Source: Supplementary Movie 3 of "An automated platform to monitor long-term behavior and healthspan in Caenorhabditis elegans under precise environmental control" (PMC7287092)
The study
The authors built an automated microfluidic system that houses single C. elegans in separate chambers, controls temperature and bacterial food, and records behaviour repeatedly over the lifespan in different genotypes and conditions.

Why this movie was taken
It is one of three example time-lapses (Movies 1-3), each of a different wild-type (N2) worm. One worm is in a circular chamber, 1.5 mm in diameter, in liquid with flowing E. coli HB101. It was kept at 20 °C and OD600 10 from L4 to Day 1 adult, then at 25 °C and OD600 5 from Day 2. The compound C22 prevents viable progeny. Images are monochrome under red LED light, with no fluorescent marker. The system records 10 s clips at 14 fps twice an hour; the movie compiles clips from successive ages, shown at twice speed, so time jumps between clips. Printed labels give the stage, from L4 to Day 24 Adult. Parts of neighbouring chambers show at the edges. No scale bar.

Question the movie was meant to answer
What do the worm's appearance, posture and movement look like at each age in the chamber?

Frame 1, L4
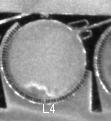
The system is one wild-type *C. elegans* hermaphrodite, housed alone and fed by flowing *E. coli*. The worm moves by alternately contracting dorsal and ventral body-wall muscles. Excitatory cholinergic motor neurons drive one side while GABAergic neurons relax the other, and the muscles work against a pressurised body cavity and elastic cuticle, so bends travel along the body. The pharynx pumps in bacteria, which fuel growth, egg production and fat and yolk stores. From other work, muscle structure, motor neuron signalling and feeding all decline with age, though not in step. Because C22 prevents viable progeny, this individual can be followed to Day 24 without offspring confusing the record, and its size, posture and movement can serve as readouts of that decline.

At L4, the last larval stage, the worm is still slender and spans well under half of the 1.5 mm chamber, roughly 0.7 mm along its body, as expected before adult growth. It lies near the chamber wall with several opposing bends, so muscles on both sides are probably holding or propagating a wave. The tissues stand out bright against the medium without any label, probably by scattering light. One frame cannot show whether the worm is swimming or pausing, and head and tail are not distinguishable.

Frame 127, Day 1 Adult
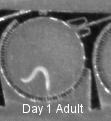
Between these clips, the worm has moulted into adulthood and grown, going by the stage label and its size; the moult itself falls in the gap. Its body now measures roughly 0.9 mm along its curve, about a quarter longer than at L4, and is clearly thicker. Underneath, bacterial food is probably being turned into larger muscle, intestine and hypodermis cells and an expanding germline, since *C. elegans* adds few somatic cells at this stage. The body stands out more sharply, partly because a thicker animal should scatter more light, but the background also darkened, so brightness is not a clean measure of tissue.

The L4 was not simply pausing: its bends rearranged during the clip, changing least towards its end, while it stayed beside the same stretch of wall, so its motor circuit was active with little net travel. The adult holds a deep bend with a shallower opposite one, showing strong, flexible body-wall muscle. Its finely tapered end by the wall is probably the tail.

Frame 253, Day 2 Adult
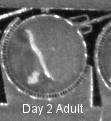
The Day 1 adult alternates between short bursts of swimming-like bending and tight coils that it holds still. It rolls into a compact ring and stays there for roughly two to three seconds, opens through an S and a U over about two seconds, then loops and coils again until the clip ends, so more than half the clip is spent coiled. The ring's midline is too short for its extended body length, so the worm must overlap itself. Body-wall muscle on one side is probably contracting along nearly the whole length while the other side relaxes. Because the coil is held, opened and re-formed, it looks like a motor state rather than paralysis; in other work, swimming worms can stop and curl into an O in the same way (PMC4102393). What triggers it here is unclear.

By Day 2 the worm lies extended with shallow bends and measures about 1.1 mm, so it has kept growing, though this single posture does not reveal how it is moving. A bright, lobed clump about 0.2 mm across has appeared nearby, probably eggs laid between clips, since self-fertilised hermaphrodites are near peak laying at this age and C22 should stop the embryos surviving. Similar clumps beside the study's two companion wild-type worms at this age fit that reading, but aggregated bacteria could look similar. Warming to 25 °C and halving the food coincide with these changes, so age alone cannot be credited.

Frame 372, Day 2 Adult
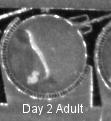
The Day 2 worm is neither swimming nor coiling here. It bends one end while the rest of its body stays almost still. The fine tip near the clump sweeps steadily in one direction until it hooks back toward the clump, then eases slightly. Body-wall muscle on the inside of that hook is probably contracting locally, without launching a wave along the trunk. From other work, swimming adults bend about once or twice a second, so this slow, single sweep suggests a resting or dwelling-like state rather than failing muscle, given the vigorous bending on Day 1. Passive deflection by flow is less likely, as nearby material stays put.

The tip's fine taper suggests a tail, but a head probing for food would also move this way, and pharyngeal pumping cannot be seen. The clump keeps its size and position, so this clip offers no sign of further egg laying.

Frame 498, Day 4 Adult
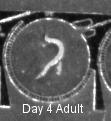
The worm goes almost quiet on Day 3, then by Day 4 has taken up a different, more strongly bent posture, so the stillness did not last. Through the Day 3 clip it keeps the same S-shape. Its only movements are a shift of the end by the wall in the first half second and a slow drift of the neighbouring third of the body, about 0.03 mm over the clip. Steady tone in opposing body-wall muscles, or elastic recoil with little drive, could keep that shape, and weak local contraction or flow could make the drift. Satiety-like quiescence on plentiful food is plausible, as are the minutes-long rests that worms take between swimming bouts in liquid (PMC2834598); ageing paralysis is unlikely. Day 4 gives only a posture so far.

The body stays near 1.1 mm but looks thicker by Day 4, probably from growth and retained eggs. The clump reaches the far wall on Day 3 and is gone by Day 4, probably carried by flow. A new strand about 0.2 mm long meets the body near its middle, where the vulva lies, so it may be eggs just laid or still attached. C22 is known to disrupt eggshell formation (PMC10544340), which might make embryos stick together. Drifting debris or extruded tissue remains possible.

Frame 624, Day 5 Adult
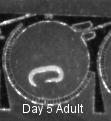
On Day 4 the worm is in a mostly resting state, moving one end while its trunk stays parked. Its blunter end, probably the head because the opposite end tapers to a fine tip, swings inward early in the clip, then makes only slight adjustments near a small particle. Neck muscles are probably being driven by head motor neurons without a wave passing down the body. This could be local probing for food, though neither feeding nor intent can be seen. The tail tip also shifts slightly at first, so residual posture settling is possible.

The strand beside the body keeps its shape throughout, giving no sign of active laying, and is gone by Day 5. That favours shed, flow-cleared eggs or debris over persistent extruded tissue.

By Day 5 the worm has moved and curled both ends toward the same side, so it can still bend deeply. At roughly 1.1-1.2 mm and slightly thicker, it shows no shrinkage yet; this single posture cannot distinguish swimming from a held curl.

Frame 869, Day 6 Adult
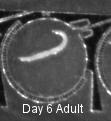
The worm is back in an active state, first with whole-body bending and then with fast, rhythmic bending led from one end. On Day 5 it opens from the double curl into an arch, then a deep S, then coils one end tightly while the other stays nearly straight. Dorsal and ventral muscles contract in changing patterns along almost the whole trunk. In the second half of the clip a bend that forms at one end creeps inward over about a third of the body in some three seconds, so here the motor circuit is visibly passing a bend along.

On Day 6 one end, probably the head, throws deep bends from side to side, reversing at least a dozen times in the clip, while bending fades to slight flexing in the rear 40%. That is a rhythm of at least about 0.7 cycles per second, swimming-like, and it turns the worm and carries its middle about 0.3 mm. Motor neurons are therefore alternating both sides quickly, and the fading could be weaker posterior drive or simply an end that follows passively. This supports reading Days 2-4 as resting behaviour rather than failing muscle. In other work, serotonin stabilises dwelling and PDF neuropeptides stabilise roaming (PMC8660023); whether they act here is a guess.

The body now measures about 1.2 mm, with no shrinkage. A small mid-body bump on Day 6 could be the vulva or an adhering egg.

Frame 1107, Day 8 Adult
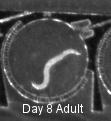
The worm still bends deeply, but its rhythm has collapsed from Day 6's rapid alternation to one slow swing per clip. On Day 7 the blunter end, probably the head, swings from a hook on one side through an upright pose to a tight hook on the other, deepening the bend near mid-body while the tapered tail half barely shifts. On Day 8 the same end curls, then uncurls, reaches toward the wall and bends the opposite way, with the rear still hooked. In both clips the front bends creep slowly toward the moving end, by about a fifth to a quarter of the body in four to five seconds. If that end is the head, this is the tail-to-head direction used in backing up, yet the body hardly slides.

Anterior muscle can therefore still bend strongly to both sides, but the pattern driving it cycles far more slowly and leaves the posterior shape held. A dwelling-like state would do this, as would early ageing of the motor circuit. The study's authors also note that worms on the chip shift from swimming toward crawling-like movement once their size confines them, though this worm was already near full size on Day 6. In other work, transmitter release at motor synapses falls from about day 7 while muscle holds up until days 11-15 (PMC3895751), but nothing here separates these causes.

The body measures roughly 1.2-1.3 mm, with no shrinkage. Day 6's bump is no longer evident, favouring an adhering egg, though the worm may have rolled.

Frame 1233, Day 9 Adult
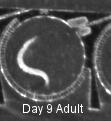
The worm has dropped back into a quiet state, more like Days 2-4 than the strong front-half bending of Days 7-8. By Day 9 it holds a broad curve with a shallower opposite bend, and the trunk and one end stay almost fixed throughout the clip. Only the fine tip of the other end moves, staying bent for most of the clip and then unhooking in the last few seconds until it continues the line of the trunk. Muscle on the inside of that hook is probably relaxing while internal pressure and cuticle elasticity straighten the end. Weak contraction of the opposite muscle, or gentle flow, could also contribute.

Nothing alternates here, so there is no evidence of rhythmic motor drive. That could be ageing of the motor circuit, but the equally quiet Day 3 worm recovered, so a resting bout remains as likely. Both ends look tapered, leaving head and tail uncertain. The body remains about 1.2-1.3 mm, with no evident shrinkage.

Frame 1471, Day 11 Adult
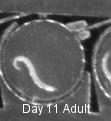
The worm stays in a low-activity state on Days 10 and 11, so its quiet now spans three successive ages. On Day 10 it keeps its sharply bent posture but moves slowly within it. The far end dips outward over the first three seconds and then draws back, while the corner near the wall pushes outward and the short limb beyond it pulls away from the wall, so the arch ends about 0.05 mm from where it began. This is a slow, single change of direction with no bend travelling along the body, probably weak local contraction and release. By Day 11 the worm has taken up an S with one end tightly hooked, then holds it almost unchanged.

The new posture, and the depth of the hook, suggest that body-wall muscle can still bend the worm strongly between clips. What seems reduced is the drive to start or sustain rhythmic alternation. Ageing motor neurons or their modulators probably contribute, and slower muscle relaxation could too, but resting bouts can still explain it, as only short clips of each day are shown.

Length remains about 1.2-1.3 mm, with no clear shrinkage. The body looks less bright against a lighter background, which is not evidence of tissue loss.

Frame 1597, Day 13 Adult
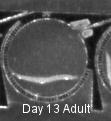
The worm stays at low activity through Day 12, the fourth successive age without vigorous bending, but it is not still. It holds a shallow S while its tapered half by the wall sinks, returns within about two seconds, then sinks again further, by about 0.05 mm, and starts back. The movement shrinks along the trunk and the other end barely shifts. The thread-like taper suggests the moving end is the tail, so posterior muscle is probably contracting and releasing slowly, twice in the clip; pulses of flow against a relaxed body could look similar. No bend travels along the trunk.

By Day 13 the worm has straightened into an almost flat line. Dorsal and ventral muscles may be equally relaxed, letting internal pressure and the cuticle straighten it, but this posture could also be a moment between bends. Reduced motor drive with age remains likely but unproven.

Length is still about 1.2 mm. A bright mid-body bump lies where the vulva would be, though similar bright points elsewhere along the body make glare possible.

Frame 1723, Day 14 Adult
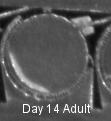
The worm stays motionless throughout the Day 13 clip, so its nearly straight, shallow S is a held posture rather than a moment between bends, as the last note allowed. Neither end probes and no bend reverses or travels, making this at least as quiet as Day 3. Low motor drive, with slack or evenly balanced dorsal and ventral muscles and a cuticle under internal pressure, would hold this shape. Ageing neurons and muscle probably contribute, but deep quiescence would look the same, and pharyngeal pumping cannot be seen.

By Day 14 the worm lies along the wall in one smooth C. Body-wall muscle probably moved it between clips, but flow pressing a limp body against the wall could produce the same curve, so this is weak evidence of locomotion.

Its visible length is roughly 1.1 mm, against 1.2 mm on Day 13. This could be early shrinkage, but an end may be lost against the wall. The mid-body bump is no longer evident, which favours glare or an adhering egg over a lasting vulval protrusion, unless the worm rolled.

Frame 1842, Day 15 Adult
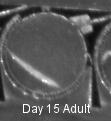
The worm remains motionless throughout Day 14, holding its C along the wall with neither end probing and no bend travelling. Motor neurons are therefore producing no visible movement. Steady one-sided muscle tone could hold the curve, as could a slack body resting against the wall under gentle flow.

By Day 15 the worm has come off the wall and lies nearly straight across that side of the chamber, so the C was not a fixed contracture or stiffening. Body-wall muscle may have moved it between clips, or internal pressure and cuticle elasticity may have straightened a relaxed body that flow shifted. This single pose cannot separate them.

The thread-like end at the wall is probably the tail, and the blunter opposite end the head. With both tips visible, the body measures roughly 1.15-1.2 mm, so Day 14's shorter length was probably a tip lost against the wall rather than early shrinkage.

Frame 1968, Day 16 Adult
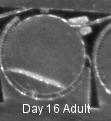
The worm shifts visibly again on Day 15 after two still ages. It starts in the same nearly straight pose, then about two-thirds of its length, including the thread-like tail end, swings some 0.05 mm toward the nearby wall over roughly two seconds and stays there. The blunter end, probably the head, holds its place. Bright points on the body fade as it moves, so it may also roll slightly. A brief, weak contraction of body-wall muscle could make this swing, but flow pushing a slack body hinged at one end could too. No bend alternates or travels along the trunk, so motor drive remains low, probably from ageing neurons and muscle, though deep quiescence remains possible.

By Day 16 the worm has shifted and now bends gently near its thread-like tail, with both ends at or close to the wall. Residual posterior muscle tone could make that bend, or the wall and flow could shape a slack body, so the new pose does not establish active locomotion.

It measures roughly 1.1-1.15 mm and looks slightly slimmer. Shrinkage may be starting, but sharper focus and an oblique lie make this uncertain.

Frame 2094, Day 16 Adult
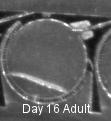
The worm's motor system stays silent through the Day 16 clip. The gentle bend near its thread-like tail neither deepens nor relaxes, the blunter end, probably the head, does not probe, and no wave crosses the trunk. The worm and chamber shift together as the view drifts, so that displacement is not locomotion. The small swing of Day 15 has not continued, and of Days 13-16 that is the only clip to show the body moving.

Flow does not visibly sway the body during the clip, perhaps because both ends rest at or near the wall. The tail bend could therefore be steady posterior muscle tone or the passive shape of a braced, slack body. In other work, old worms that no longer move spontaneously can still respond to touch, so weak motor drive need not mean that muscle can no longer contract. This clip applies no evident stimulus and cannot show pharyngeal pumping, so deep quiescence, or even death, cannot be excluded from it alone. Length holds near 1.1 mm.

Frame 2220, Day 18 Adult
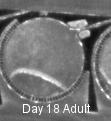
The worm still changes posture between ages, but its motor system produces no visible bending during the Day 17 clip. It has moved from lying across one side of the chamber to a shallow S with opposing curves, which it holds with neither end probing and no wave travelling. Since Day 13, only the small swing of Day 15 has shown the body moving within a clip.

By Day 18 the worm lies close to its Day 16 site, but one end is bent much more sharply. Occasional body-wall contractions between clips would explain these changes of shape as well as place, making death less likely. A companion wild-type worm in this study visibly bends one end during its own Day 17 clip, so muscle can still act at this age. Flow could still have carried and reshaped a slack body here. If the worm is alive, the motor circuit probably activates too rarely for short clips to catch, with ageing muscle limiting each movement.

On Day 17 one end appears clear of the wall, so bracing at both ends cannot fully explain the stillness. Length is roughly 1.05-1.1 mm, consistent with slight shrinkage, although blurred tips make this tentative.

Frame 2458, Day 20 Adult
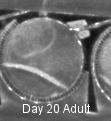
The worm's hooked end gradually opens over three ages while the opposite end stays at the same stretch of wall, but its motor system still produces no propagating bend. During the Day 18 clip the hooked half dips by roughly 0.02 mm, mainly in the middle of the clip, and then largely recovers, a faint movement that weak muscle or a flow pulse could make. By Day 19 the hook is much shallower and the worm holds still, and by Day 20 the body is nearly straight, reaching the wall at both ends. Muscle inside the hook has probably relaxed, letting internal pressure and cuticle elasticity straighten the body; weak opposing contraction or flow could also do this. The opening shows that the hook was not a fixed contracture, but does not prove the worm is alive.

Visible length recovers to about 1.2 mm, so the tentative shrinkage reading for Days 16-18 was probably due to obscured tips.

A faint curved strand now trails from the inlet, continuous with a streak upstream. It is probably a bacterial streamer or biofilm carried in with food, since it is far thinner than the worm.

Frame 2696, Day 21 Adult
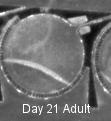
The worm's motor system produces no visible change either within the clips or across this age gap. It lies motionless throughout Day 20, and on Day 21 it still has the same gentle curve with both ends at the same stretches of wall. Earlier still clips were usually separated by a new posture, so the evidence for occasional movement between clips is missing here. The worm could have moved and returned, but nearly absent motor neuron drive, probably combined with aged muscle, is simpler.

Internal pressure, cuticle elasticity and bracing at the wall could hold this shape without any muscle work, so deep inactivity and recent death look alike. A touch response or pharyngeal pumping would separate them, but neither can be assessed here. The body keeps its smooth outline, thickness and length of about 1.2 mm, so no gross collapse or tissue breakdown is visible, though this does not establish life.

The inlet strand persists but is fainter and slightly reshaped, consistent with a flexible bacterial streamer.

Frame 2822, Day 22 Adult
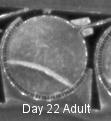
The worm's motor system again shows no output. On Day 22 the body keeps the gentle curve it has held since Day 20, with both ends at the same stretches of wall, and neither end probes nor does any bend travel during the clip. One unchanged pose across three ages makes even rare body-wall contractions between clips less likely. It fits near-complete loss of motor drive, or death, better than an ordinary resting bout, though movement and return between clips cannot be excluded.

The inlet strand has gone, leaving only diffuse patches, which supports a loose bacterial streamer broken up or cleared by flow. The worm stayed put meanwhile, probably braced by the wall, so its stable shape need not involve muscle tone.

Length remains about 1.2 mm and the outline is intact. From other work, a dead worm's cuticle can outlast its inner tissues, so this does not show life. A slight mid-body bump could be the vulva, adhering material or sharper focus.

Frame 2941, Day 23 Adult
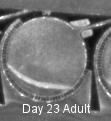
The worm's body has flipped its curve between clips: its middle, which arched toward the inlet side from Day 20 to Day 22, now bows toward the opposite wall, while both ends rest close to their former sites. The body therefore remains flexible rather than locked in a contracture. A weak contraction of body-wall muscle on the new inner side could have buckled it over, so the Day 22 note's lean toward near-complete motor loss or death is weaker. However, flow pressing on a slack body braced at its ends, or a roll about its long axis, could do the same without muscle work.

Through the Day 23 clip the worm holds this curve, with no probing or travelling bend, so motor drive is still not visible. Length stays near 1.2 mm and the outline is intact. This shows no gross collapse, but life remains unproven.

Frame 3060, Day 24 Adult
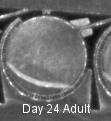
The worm's motor system gives no visible output in this last clip. On Day 24 the body keeps the bow it took up by Day 23, with both ends at the same stretches of wall, no probing and no travelling bend. The Day 23 flip was therefore not the start of renewed activity. A single weak contraction or a passive buckling by flow both still fit, because wall bracing and cuticle elasticity could hold the new curve without muscle work. The study describes this record as running to the end of the worm's life, so Day 24 should lie close to death, but near-absent motor drive and recent death cannot be told apart here without a touch response or visible pharyngeal pumping.

Length stays near 1.2 mm with an intact outline; a slightly slimmer look may be sharper focus. In this individual, fast rhythmic bending was last seen on Day 6, strong but slow bending on Days 7-8, and faint movements within clips on Days 15 and 18, while body size and form persisted to Day 24. Movement thus failed long before gross structure, probably through declining neural drive and then muscle, though the movie cannot apportion them.

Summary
The worm moves by contracting dorsal and ventral body-wall muscles in alternation under motor neuron control, against internal pressure and an elastic cuticle. From L4 to Day 1 it grew from about 0.7 to 0.9 mm, probably by turning bacterial food into larger cells and germline. On Day 1 it alternated brief swimming-like bending with tight coils held for seconds. On Days 2-4 it was mostly parked, moving little more than one end, but whole-body bending returned on Day 5, and on Day 6 one half bent rhythmically from side to side, at 0.7 cycles per second or more. On Days 7-8 bending was still deep but had slowed to about one swing per clip, again mainly in one half, probably the front. Days 9-12 showed only slow, local movements. From Day 13 to Day 24 the worm was almost motionless within clips, apart from a swing of about 0.05 mm on Day 15 and a fainter dip on Day 18, although posture still changed between some ages, including a reversed curve between Days 22 and 23. Length reached about 1.2-1.3 mm by Day 8 and stayed near 1.2 mm at the end. Declining motor drive and then ageing muscle probably explain the loss of movement, but the movie cannot separate them. The study says the record runs to the end of life; the moment of death cannot be dated from it.

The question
The movie answers this partly. Appearance and posture are clear: a slender, wavy L4; a thicker, deeply curled adult on Day 5; a nearly straight body on Day 13; one bent end on Day 18; and a smooth bow near the wall on Day 24, with no gross shrinkage or collapse. Movement is clear only within each clip: vigorous on Days 1, 5 and 6, deep but slow on Days 7-8, slight or local on Days 2-4 and 9-12, and faint or absent from Day 13. The two companion wild-type worms also lose their strong bending by about the second week and are still from Day 19, but they rest at different ages and one still bends an end on Days 17-18. Short clips of one worm cannot show how typical each state is, separate rest from decline, or prove survival. The changes in temperature and food at Day 2 also confound early comparisons.

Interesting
1. The worm went quiet on Days 2-4 and then recovered. This could be satiety-like rest, egg-laying physiology or adjustment to the new conditions. I am confident of the pattern in these clips, but not of its cause; at least one companion worm under the same conditions moved much more on those days, so it is not a fixed response to the change in conditions. Test: record more often, with unshifted controls and with serotonin and PDF mutants.

2. Between Days 6 and 7 bending slowed severalfold although its depth was kept, and the rear stayed parked. The rhythm generator or motor synapses may be weakening, or this may be dwelling or a crawling-like gait forced by confinement. I am confident of the slowing in these clips, less sure which end is the head. Test: image calcium in motor neurons and muscle along the body with age, stimulate muscle directly with a cholinergic agonist, and repeat in a deeper chamber.

3. Small movements and posture changes continued after the clips became mostly still, notably the Day 15 swing and the Day 22-23 flip. These could be rare muscle activation or flow moving a slack body; I am unsure which. Test: record continuously, stop the flow, apply touch or vibration, image pumping, and compare with killed worms.

